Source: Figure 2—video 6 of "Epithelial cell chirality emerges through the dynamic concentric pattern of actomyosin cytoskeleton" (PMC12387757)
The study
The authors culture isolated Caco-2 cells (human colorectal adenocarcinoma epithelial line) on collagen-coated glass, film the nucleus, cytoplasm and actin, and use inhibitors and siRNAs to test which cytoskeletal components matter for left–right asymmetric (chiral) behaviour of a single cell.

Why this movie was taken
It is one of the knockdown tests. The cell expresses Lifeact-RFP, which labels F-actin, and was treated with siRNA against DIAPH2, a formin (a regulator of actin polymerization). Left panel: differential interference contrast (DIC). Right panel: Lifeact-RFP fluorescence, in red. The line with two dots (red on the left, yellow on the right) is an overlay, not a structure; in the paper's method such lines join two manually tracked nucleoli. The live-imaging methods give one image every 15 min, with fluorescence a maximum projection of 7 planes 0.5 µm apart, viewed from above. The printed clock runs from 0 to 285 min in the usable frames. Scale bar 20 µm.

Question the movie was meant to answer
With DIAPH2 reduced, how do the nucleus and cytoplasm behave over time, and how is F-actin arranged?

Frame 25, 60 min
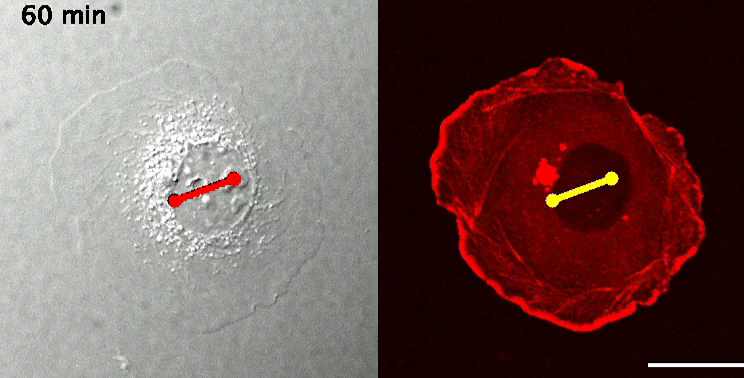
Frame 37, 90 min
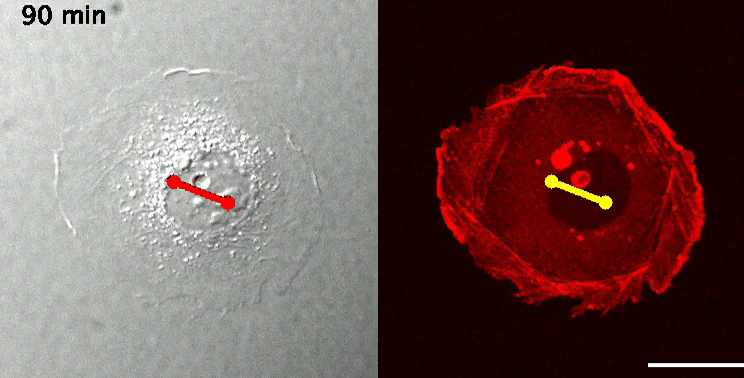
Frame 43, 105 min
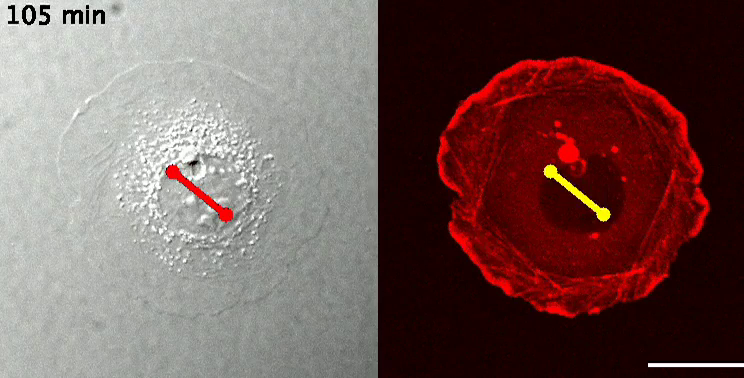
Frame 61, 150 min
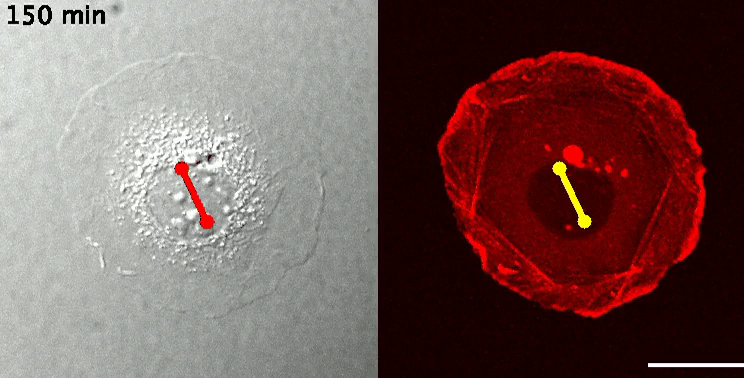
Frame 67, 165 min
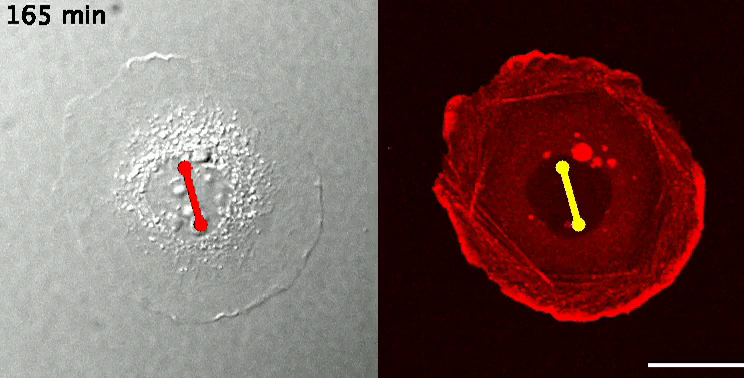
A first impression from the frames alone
Turning drops abruptly to less than half speed within one interval, rather than decaying gradually. Frames: the nucleolar axis turns about 20° per interval from 45 to 105 min (more between 15 and 45 min), then about 7-10° from 105 to 120 min and stays near 9° until 195 min, with a smaller second drop to about 6-7°. The drop directly follows a broad retraction at 90 min and re-spreading at 105 min. It also coincides with loss of the Lifeact ring on the vacuole-like body and completion of the polygonal bundle frame. Nucleolar separation is nearly steady afterwards, so tilt alone is unlikely to explain it. Established: gradual loss of a driver or dilution of tension would normally give a smooth decline. Inference: the swirl may have preferred speeds, switched by a change in contractile organisation or core-cortex coupling. The coincidences are from one cell, and the knockdown cannot be assigned as the cause.

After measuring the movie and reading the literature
Nuclear slowdown is real; sharp steps are drawn
In the one cell filmed here the nucleus really turns more slowly later on, but the sharp drops and steady speeds were read from a tracking line that moves in straight lines between a few fixed positions, so they are not evidence that the cell switches speed.

What could not be done comes first. Testing for speed switching needs minute-scale sampling in many control and knockdown cells; here there is one DIAPH2 cell at 15 min. No cause was tested.

The first reader saw turning halve within one interval after 105 min, hold steady, and drop again after 195 min, and proposed that the swirl has preferred speeds. The angles came from the drawn line joining two nucleoli, so I checked that line.

Its dots travel in straight lines at constant speed between 0, 60, 105, 195 and 285 min. Five of 20 positions reproduce the other 15 to 0.6 px rms, and bends occur only there. Both reported drops fall on these positions, and the fast 15-45 min phase is what two points give when moved in straight lines past each other. Of three other movies with an overlay, two (control, SMIFH2) show sparse bends and DAAM1 does not. Hand placement followed by interpolation is my inference; Methods name manual tracking only.

I then measured turning without the line. The bright Lifeact body and the masked DIC nuclear texture agree with each other (r = 0.85; 0.54 after 105 min). Both confirm a net slowdown, from about 20 to 8-9 degrees per interval. Neither shows plateaus: the SD after 105 min is 4-5 degrees, against 1.5 in the overlay. A second decline is at most mild (9.5 to 7.7 and 9.3 to 7.3).

How sharp the first drop was remains open. The 105-120 min texture value ranges from -6 to 12 degrees with window placement, and an earlier version gave 15. Step models are slightly better for the body and for the average of both measures, but at 75 min, not 105; texture alone does not separate step, exponential and linear. An earlier texture series did favour a step at 105 min, as did one hand-read blob pair, while another pair did not. I put a real fast drop somewhere in 60-120 min at about 30%.

The link to edge retraction rests on one coincidence at 75-90 min; over 19 intervals area change and turning do not correlate (r = 0.16 and -0.08).

Slowing itself is ordinary: Figure 1B plots untreated cells whose rotation slows, and DIAPH2 siRNA does not change mean speed in the paper. Against this, the one control overlay I measured does not slow.

By eye, the figure's 30 and 60 min stills resemble this movie's 15 and 30 min frames, so absolute rates may be off by two.

Conclusion: the slowdown is real in 1 of 1 cell; the plateaus and the exact step times are annotation artefacts; preferred speeds are unsupported.

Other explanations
1. True switch between preferred speeds.
For: step models are slightly preferred for the body and the average; pre/post means differ more than twofold.
Against: best step time differs between measures (75 vs 105 min); both dip at 75-90 min and then partly recover (body 8 then 20; texture 14 then 16); no plateau afterwards. Needs 1-2 min sampling in many cells: not possible here. About 10% for preferred speeds; a single fast drop without preferred speeds is more likely (about 20%).

2. Gradual decay (exponential, tau about 190-205 min).
For: marginally best for texture. Against: not for the body. About 40%; the rest is irregular change fitting neither.

3. Edge retraction and re-spreading sets the speed.
For: area falls 5% at 75-90 min when both measures dip, and rises 7% at 90-105 min when the body rebounds. Against: over 19 intervals r = 0.16 (body) and -0.08 (earlier texture series). One event. About 10%.

4. The vacuole-like body hinders rotation, or spoils tracking.
It dents the nuclear edge at 105-120 min, where registration is ambiguous. No causal test. About 15% as contributor.

5. DIAPH2 knockdown.
Against: no change in mean speed in the paper (p = 0.61, n = 18 vs 10), and untreated cells also change slope (Figure 1B). For: the one control overlay I measured does not slow. About 5%.

6. Tilt, focus or bleaching.
Dark nuclear disc stays at radius 41-44 px and mean Lifeact at 102-110: unlikely for the net slowdown, not fully excluded for single intervals.

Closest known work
PMC12387757 (source, opened) is nearest. Same: Caco-2, same assay; Figure 1B shows untreated single cells whose rotation slows or changes slope. Different: no analysis of steps, and no mention of interpolated overlays in the parts read. Left as new: nothing biological; only the caution that these overlays cannot be used for interval-by-interval speed.
PMC6432717 (opened at passages): nuclei rotate with chiral actin swirling in fibroblasts and latrunculin-treated keratinocytes; DIAPH1 matters there. No speed-step analysis in the passages read.
PMC6237597 (opened at passages): mentions Caco-2 nuclear rotation; no speed time course in the passages read.
PMC4269833 (abstract only): chiral torque from the actomyosin cortex.
Searches returned no report of stepwise nuclear rotation speed.

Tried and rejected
Granule-ring registration: intensity correlations 0.13-0.26, unusable. A blurred-minimum nuclear centre gave failed early values (39, -24 deg); from 60 min it gave 21, 12, 18, 15, 12, 6, 9, 12, -6, 3, 12, 12, 3, 12, 9 deg, a more gradual decline. Texture at 60-75 min ranged from -16 to 26 deg across windows. A check returned nothing. Cell-centred angles of the bright body gave different steps (e.g. 50 deg at 30-45 min, -13 deg at 120-135 min) because the radius is small and the centre shifts; nucleus-centred angles were used, but this is a choice. Hand reading of one blob pair gave about 9, 24, 6, 10, 9 deg from 75 to 150 min, which would fit a sharp drop at 105 min; another pair appeared to turn about 25 deg at 105-120 min, which would not. Neither is used as proof.

